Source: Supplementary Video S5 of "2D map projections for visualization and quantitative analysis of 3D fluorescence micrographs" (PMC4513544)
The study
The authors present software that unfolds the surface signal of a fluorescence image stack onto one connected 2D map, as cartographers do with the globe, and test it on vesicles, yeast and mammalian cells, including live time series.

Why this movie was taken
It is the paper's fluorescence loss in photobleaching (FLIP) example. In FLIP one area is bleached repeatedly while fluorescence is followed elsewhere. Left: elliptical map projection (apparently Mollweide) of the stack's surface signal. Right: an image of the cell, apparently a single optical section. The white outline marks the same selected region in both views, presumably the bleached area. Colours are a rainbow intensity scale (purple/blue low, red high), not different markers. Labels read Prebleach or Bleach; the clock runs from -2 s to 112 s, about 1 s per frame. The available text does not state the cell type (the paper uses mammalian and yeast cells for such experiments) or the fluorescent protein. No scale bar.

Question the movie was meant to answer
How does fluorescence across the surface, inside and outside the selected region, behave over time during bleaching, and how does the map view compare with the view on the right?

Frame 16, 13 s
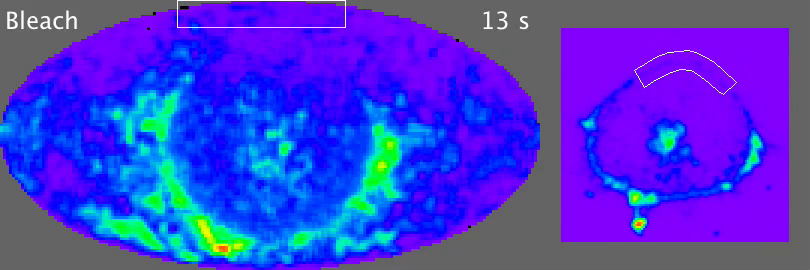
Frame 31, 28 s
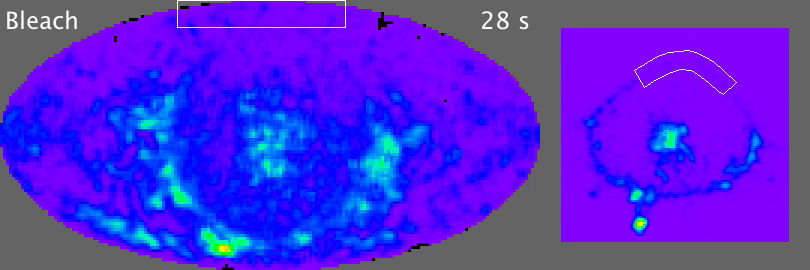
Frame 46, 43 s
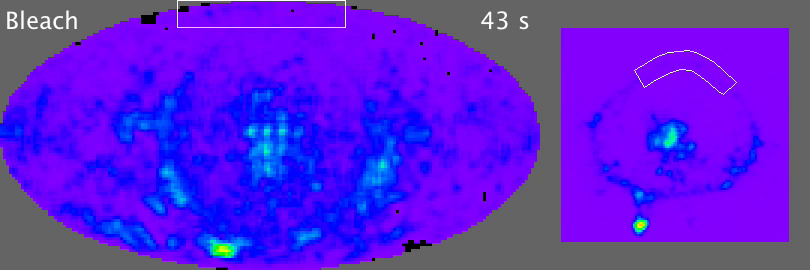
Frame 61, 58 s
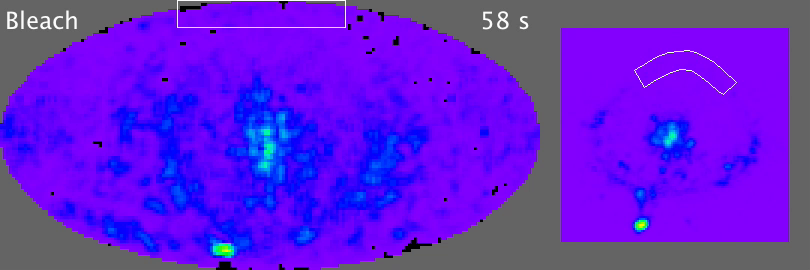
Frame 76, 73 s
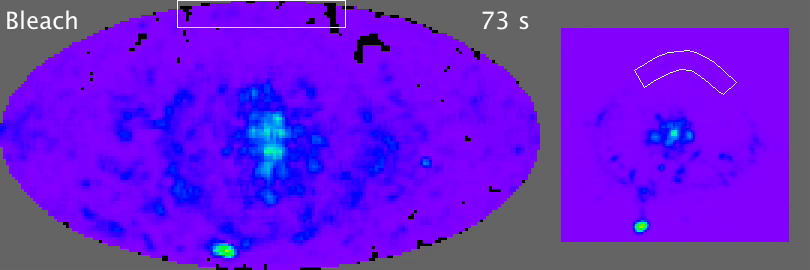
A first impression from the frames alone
A membrane body keeps about half its label while its neck and base empty almost completely. Seen: the membrane at the neck base falls close to background by about 73 s, while the body loses just under half its signal over the whole movie and ends as the brightest structure. Known: thin necks can slow the escape of membrane proteins, as in dendritic spines. Inference: the far rim drains with a shared half-time near 15 s, so a freely connected body should have followed it. The neck may restrict diffusion, the body may hold packed or internal membrane, or the body may be almost pinched off. It is a good candidate for a natural diffusion-limited compartment on this cell, and it also sets an upper limit on general imaging bleaching.

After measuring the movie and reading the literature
A stalked surface body keeps its label
In one cell, while repeated bleaching drained the label from the cell surface, the one bright body on a thin stalk kept about half of its label even after the stalk itself had emptied, so most of that label hardly exchanges with the stalk, for a reason this movie cannot show.

No test in this movie can show the cause: the body was not bleached alone, there is one label, and no unbleached cell. The count is one body on one cell.

What is seen is sound. One arc of the surface is bleached repeatedly and the rest drains. Opposite the arc, a bright body on a thin stalk keeps 0.48 of its integrated signal and 0.55 of its peak at 110 s, while the stalk and its base fall to about 0.09 and 0.08. The display is unsaturated in frames checked. Corrections to the first reading: the base still holds 0.21 at 73 s, and rims drain with half-times from 13 to 31 s, not one shared value.

The reader first suggested a stalk that restricts diffusion. If a uniform stalk were the resistance, its middle should lie halfway between body and base. From 60 s it lies at the base level, whereas synthetic halfway stalks put through the same measure read 0.50, or 0.20 in the worst background assumed. So resistance along the stalk is unlikely to be the whole story, though a slight rise towards the body remains. Even with no imaging bleaching at all, the late loss of 0.0054 per s allows an exchange half-time no shorter than about 90 s (my arithmetic). A GPI-anchored protein, the probable but unstated label here, refills spine heads in 3-4 s (PMC4262254).

Several measurements limit this. The body does not lose label at one steady rate. A body with 14-37% mobile label, or exchange that stops at 15-30 s, fits better than zero exchange, and my earlier limit on exchange is withdrawn. The Golgi-like centre has a similar late rate over 40-112 s but not over 60-112 s (0.0054 v 0.0029), so it is only a rough guide to imaging bleaching. Colour conversion and clipping add uncertainty.

I therefore claim only that most label in this one body hardly exchanges with its stalk. A nearly sealed vesicle, packed or internal membrane, and immobile label all remain possible. Sealing during the recording is allowed but not required: the body suggests 15-30 s, the stalk 40-60 s, and the stalk change is weak when judged against the bottom rim.

The paper mentions the movie only in a list of uses, and no figure or supplement passage found analyses it. Neither other movie opened can test it. Stalked surface vesicles are well known (PMC8448080), so this is a modest new case.

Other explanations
A. Continuous membrane, the stalk's narrowness alone slows escape: 0.17. For: early midpoint position, small late rise towards the body, slow body loss. Against: late stalk at base level in a test that detects a midpoint stalk, although an assumed hidden background of 20 shrinks the margin.
B. Body sealed or severed during the movie: 0.15. For: exchange stopping at a fitted time beats constant loss (BIC by 6-33), body loss slows, stalk position drops, flicker, outward drift. Against: fitted stop time is 15-30 s, not the 40-60 s suggested by the stalk; a fixed mobile fraction fits equally well (BIC within 2); stalk drop is much weaker against the bottom rim (0.25 to 0.09); the Golgi-like centre also slows early; stalk and tail light lie inside or beside the body region.
C. Display or optical artefact: 0.08. Against: unsaturated, body present in the section and on the map in frames viewed. For: lossy colour movie, clipped background, colour scale read by eye.

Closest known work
Nearest opened: PMC4262254 (passages): FRAP of dendritic spines; GPI-mRFP half-time 3.0-3.7 s, transmembrane CD4-mRFP 5.7-8.4 s. Same: small head on a membrane stalk. Differs: those heads refill in seconds; most label here stays for about 2 min. Left as new: one non-neuronal body whose stalk empties while the body does not.
PMC3365919 (passages): theory that head residence depends on neck length, radius and junction shape.
PMC8448080 (passages): review of vesicles on filopodia, retraction fibres and nanotubes; same appearance; no bleaching passage found by my terms.
PMC9950420 (passages): migrasomes on retraction fibres; no FRAP or diffusion passage found.
PMC3532368: no match for FLIP.
PMC5576516: abstract only; scaffolds as frictional barrier on tubes.

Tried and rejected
Pure imaging bleaching with zero exchange, my first reading from a check: beaten by two-phase models. 'At least forty times slower than spines': withdrawn, it relied on that model. Golgi-like centre as exact bleaching control: only approximate, ratio slopes differ by window. Detached specks as control: too dim, they vanish. One shared 15 s rim half-time: not supported. Saturation: none in frames checked. A check body tracking was corrupted by the grey border from 58 s on; checks replace it. Positive controls of the a check model (stalk, bottom rim) returned fast exchange but fitted poorly (SSE 0.48-0.59; left rim 0.82).

